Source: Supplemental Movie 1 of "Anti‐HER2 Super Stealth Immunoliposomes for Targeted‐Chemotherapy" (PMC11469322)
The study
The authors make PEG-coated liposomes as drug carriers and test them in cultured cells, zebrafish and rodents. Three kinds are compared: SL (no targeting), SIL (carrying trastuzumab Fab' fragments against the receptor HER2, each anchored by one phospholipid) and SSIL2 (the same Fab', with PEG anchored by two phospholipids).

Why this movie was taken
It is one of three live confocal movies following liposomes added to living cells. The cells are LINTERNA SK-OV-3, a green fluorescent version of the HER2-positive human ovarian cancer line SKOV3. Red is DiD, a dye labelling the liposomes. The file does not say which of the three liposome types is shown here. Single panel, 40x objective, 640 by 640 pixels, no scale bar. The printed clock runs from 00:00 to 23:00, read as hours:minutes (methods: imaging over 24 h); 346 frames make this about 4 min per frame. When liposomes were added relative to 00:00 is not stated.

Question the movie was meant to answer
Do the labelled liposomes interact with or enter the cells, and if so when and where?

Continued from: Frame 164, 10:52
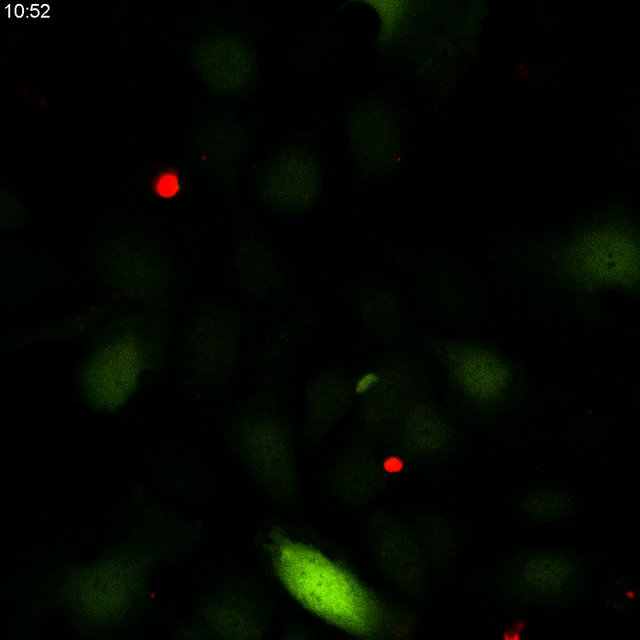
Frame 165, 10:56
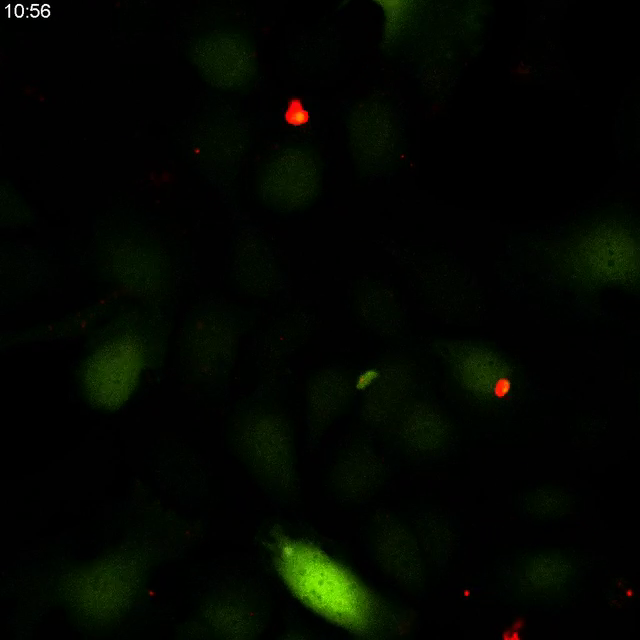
The two large DiD bodies keep drifting above the attached cells, and look more like remains of detached cells than pure liposome aggregates. Both have again moved by a similar distance in the same direction, if they are the same two, as fluid flow would do; the body seen at 01:04–01:12 also headed this way. The upper one is now lobed, probably because it has tumbled, and both now show cores carrying the fluorescent protein's signal. Equally DiD-bright parts lack that signal, so bleed-through of the dye is unlikely, and a dying cell or bleb retaining some protein explains it best, although autofluorescence is possible. The lower body overlaps a spread cell's edge, too abruptly for ordinary uptake.

The upper cells' faint DiD group reappears where the first body had covered it. It stayed put while the body moved on, strengthening the case for association with a dim cell, either inside it or on its surface.

The brightest cell gains a small bright knot at the base of its frayed end, perhaps a thickened fold of cytoplasm near that adhesion, while the fragment persists.

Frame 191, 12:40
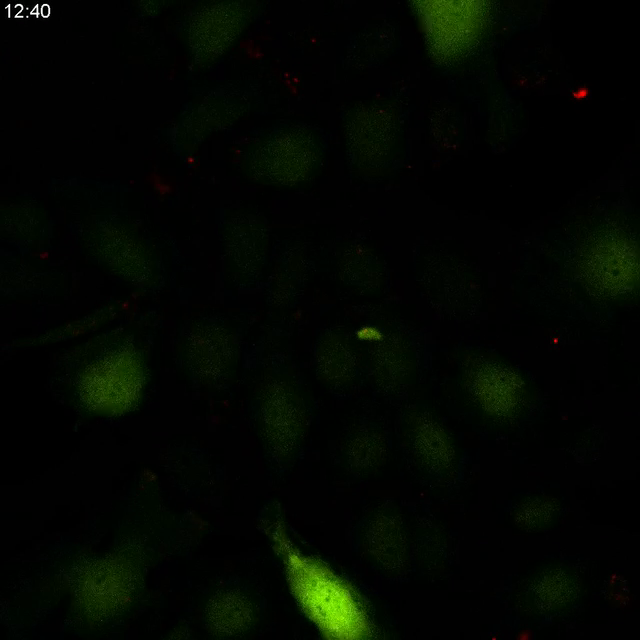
The brightest cell is stretching at both ends of its frayed region, so that end is not just a passive anchor as I implied. A thin, perforated sheet spreads from it by 11:32, then narrows into a ragged tail as the body moves away. Actin-driven protrusion followed by tension against adhesions would explain this. The bright knot stays at the tail's base and becomes a pointed fold, so it is probably thickened cytoplasm.

The isolated fragment persists and travels in step with the two dim cells beneath it, rotating to cap their shared border. This favours passive carriage over self-propulsion. Small DiD spots within its outline argue against complete dye dispersal, but binding, uptake or engulfment by a neighbour remain possible.

Both large DiD bodies are gone by 11:12, and the spread cell that one overlapped keeps no obvious DiD, which confirms passing contact. Meanwhile, more DiD specks collect among the upper cells, and a smaller clump lingers near one side from 11:32. They may be endosomal or surface-bound; widespread uptake is still not shown.

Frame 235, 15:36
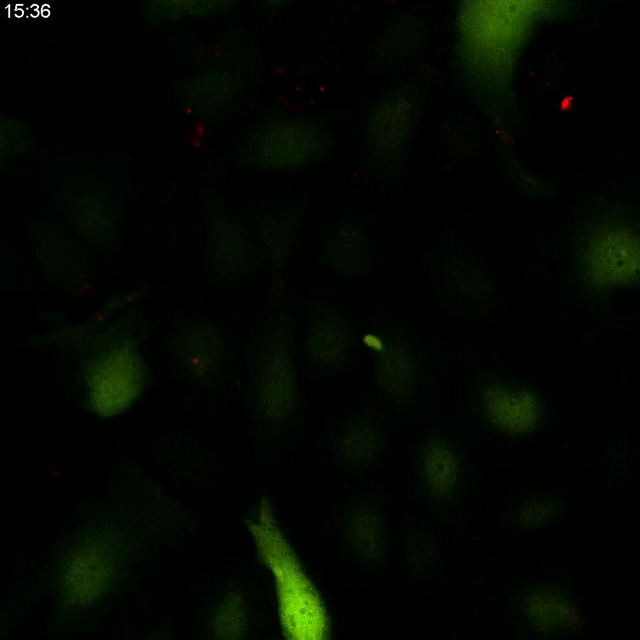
The brightest cell refills its frayed tail. The thin sheet thickens into a scalloped arm by 14:08–14:36, and by 15:36 it is broad, full of fluorescent protein and forked at its tip. Cytoplasm has probably flowed outward as actin strengthens this end, with the two prongs under tension at separate adhesions. The bright knot at its base loses its prominence, as a smoothing fold would.

The central cell, at the upper edge, lengthens a process that was already a short lobe at 12:40; it curves into a foot by 15:08. DiD specks overlie it at 15:36, on the surface or inside, though a dim cell beside it had carried specks first.

The isolated fragment rotates and lies against one dim neighbour as the pair draw apart, favouring attachment to that cell. It goes on shrinking and brightening, so it is still condensing rather than leaking. Its DiD spots are no longer distinct, leaving retention uncertain.

Among the upper cells, one DiD group condenses into a beaded cluster by 15:08, while another loosens. Endosome clustering fits the first, but so does surface aggregation. Just above it, a single bright speck stays at the edge of a dim cell throughout, moving with it. A DiD spot also appears over another dim cell's body from about 15:24, a possible but unproven uptake site.

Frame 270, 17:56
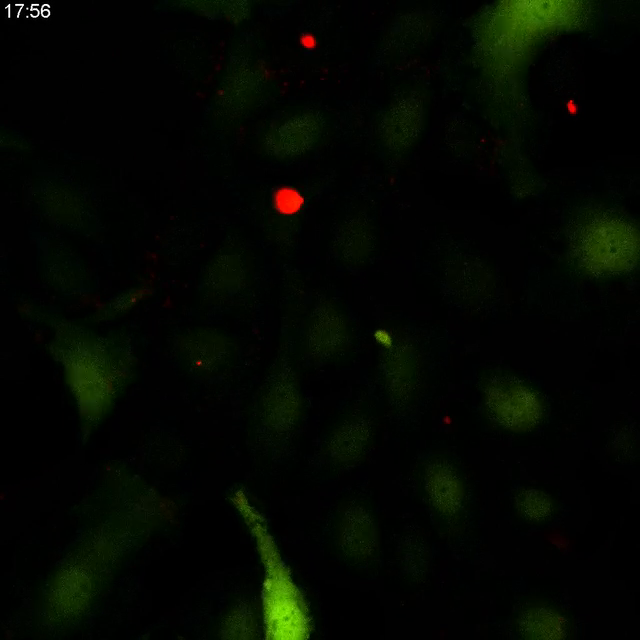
The dim cell with a DiD spot over its body now gives one of the better hints of uptake. The spot stays over the cell's central region from 15:36 to 17:56, fading and then sharpening, probably as it moves through the focal plane. An endosome or lysosome near the nucleus would fit, but a particle stuck on the upper surface remains possible without depth information.

DiD also begins to gather on two clearly visible cells. Faint label collects along the outer margin of the broad lower cell from about 16:00 and is plain by 17:00, and a little marks the tip of the brightest cell's tail at 17:56. Label at cell ends fits surface binding or vesicles there.

Among the upper cells, the beaded DiD cluster stretches out by 16:24 and largely disperses by 17:08, which argues against a permanently fused surface aggregate. A brighter clump turns in place beside the central cell, at the upper edge, throughout, so something holds it there, perhaps a barely labelled cell. Two large round bodies appear abruptly by 17:52 and have moved on by 17:56, so they are drifting.

The brightest cell loses its fork by 16:48, and its arm thins into a ragged tail, reversing the earlier refilling. The cell flanking the DiD-speckled process becomes angular and pulls out a point, probably respreading. The isolated fragment stays with its dim neighbour.

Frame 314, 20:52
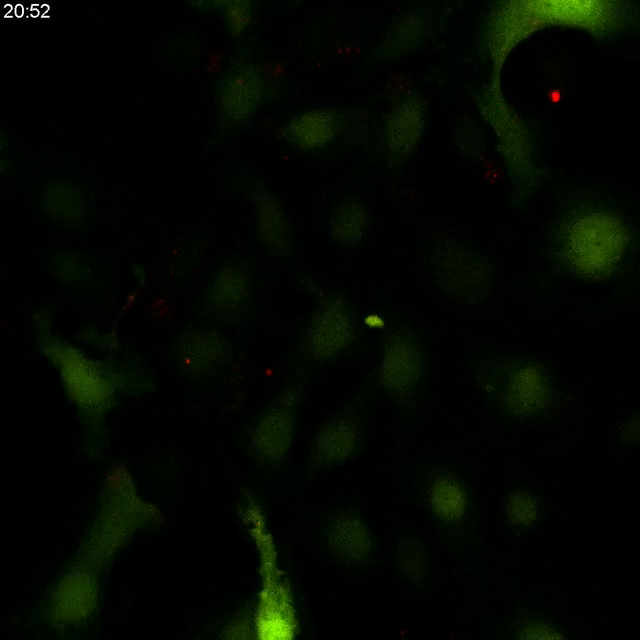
The DiD specks beside the central cell's process, at the upper edge, show late clustering. They are scattered until about 19:24, tighten by 19:52 and form a compact knot by 20:52, at the end of a dim oval cell that probably owns them. Endosomes carried together would do this, as would surface aggregation.

The central cell narrows its process around an increasingly sharp, round dark area, while a DiD clump stays within it. This supports a barely labelled cell or body pressing there and holding the clump.

The DiD spot over the dim cell persists to 20:52, five hours after first being noted, so it is stably associated, though its depth is unknown. On the flanking cell, the DiD-marked process thins to a curved thread and keeps its signal. The broad lower cell gains most: label at its far end more than doubles, as a diffuse patch with specks, so this cell is steadily collecting DiD. The pair of large round bodies has left by 18:04, confirming drift, and others pass at 18:24 and 19:00.

The brightest cell's bright cytoplasm recedes, leaving its tail perforated but anchored, with DiD near its end. The isolated fragment turns sideways by 20:24 and shifts between two dim cells, weakening the assignment to one neighbour.

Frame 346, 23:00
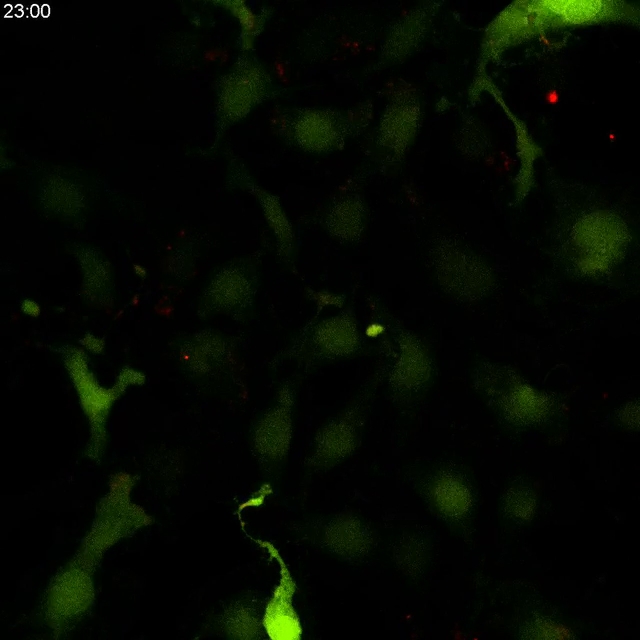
Cells across the field draw in and thin out together from about 21:20. The brightest cell drains its tail into two reservoirs: the tail narrows by about 21:32, and by 21:56 a thread joins the body to a swollen, still anchored tip, then bends and beads, probably as cortical tension pulls against that adhesion. DiD lies near the tail's end at 20:52 and at the swelling's base and thread at 23:00, suggesting local association. Such a shared change suggests a common stress as well as individual crawling, though a shift in focal plane would also sharpen thin processes.

The cell flanking the DiD-marked process becomes Y-shaped and seems to shed pieces. Its outer point becomes a compact body by 21:56 after a thin thread at 21:32, and another small body lies at the far end of the DiD-marked thread, so severing is likely, though unseen threads are possible.

The central cell, at the upper edge, thins its process and loses its sharp border with the dark area, yet the DiD clump stays, so that process is not holding it. The nearby DiD knot has loosened by 21:04, which argues against fixed aggregation.

DiD persists over the dim cell, now for over seven hours, and keeps increasing at the tip of the broad lower cell. Stable association is well supported; entry remains unproven without depth information.

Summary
SKOV3 cells carry abundant HER2, which anti-HER2 liposomes can bind and, in other work, enter through by endocytosis; the liposome type here is unstated. The cells stay active throughout. One divides at 00:16–00:20, and its daughters re-spread by 01:04. Others extend processes, hold on at their tips and retract, probably through actin assembly, adhesion turnover and actomyosin pull. The brightest cell rounds up by 02:24, respreads by 04:40, becomes a spindle by 07:20 and ends with a beaded thread to a swollen tip, when cells across the field also thin out.

DiD behaves in two ways. Large bodies drift through in a few minutes, as at 01:04–01:12, 10:48–11:04 and 17:52–18:00; some contain fluorescent protein, so they may be cell remains. Small specks stay with cells: on the central cell's process from 01:00, on a neighbour's process from 01:40, at a dim cell's edge from 07:32, and as a group that moves together from 05:28 to beyond 12:40. Label gathers at the broad lower cell's end from about 16:00. Accumulation is slow, sparse and uneven.

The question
The movie answers partly. Liposome label associates with cells from about one hour on the clock: a speck shifts with the central cell's process at 01:00–01:28, one stays with the neighbour's process and then its isolated end from 01:40 to 08:48, one stays with a migrating dim cell from 07:32, probably to the end, and a spot stays over another dim cell from 15:24 to 23:00. Yet most cells take up little. In the study's two companion movies, DiD ends up covering over thirty times more of the field and decorates most cells. This contrast fits the untargeted SL being shown here, but the file does not say so, and settings may differ. Entry is possible in places, since groups cluster and move together, but without depth or an endosome marker, surface binding remains possible. The movie alone cannot show HER2 dependence, and DiD could have left its liposomes.

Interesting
First, a process loses its link to its cell at 04:24–04:28, parts in the middle by 05:04, and its end persists to 23:00 as a fragment. From 07:20 its outline shrinks more than threefold while its fluorescent protein brightens more than threefold, so it condenses rather than leaks. It carries clear DiD until 08:48, less surely later. Cells may shed cytoplasm with bound cargo, and neighbours may take it up. I am fairly sure of the separation, unsure of its fate. Membrane and nuclear markers with z-stacks, then laser cutting of processes, would test this.

Second, the speck on the neighbour's process reverses repeatedly (02:24–04:40). This could be bidirectional endosomal transport or surface drift; my confidence in transport is low. Faster imaging with Rab5 or LAMP1 markers, nocodazole and a surface-quenchable liposome dye would separate them.

Third, DiD is clearest on thin processes, cell ends and dim cells, and sparse in the brightest cell until its tail tip carries some from 17:56. Receptor level, exposed membrane or masking by the fluorescent protein, whose signal spreads into the DiD channel, could explain this; confidence is low. Staining surface HER2, measuring DiD per cell against reporter level, and blocking with free trastuzumab would test it.

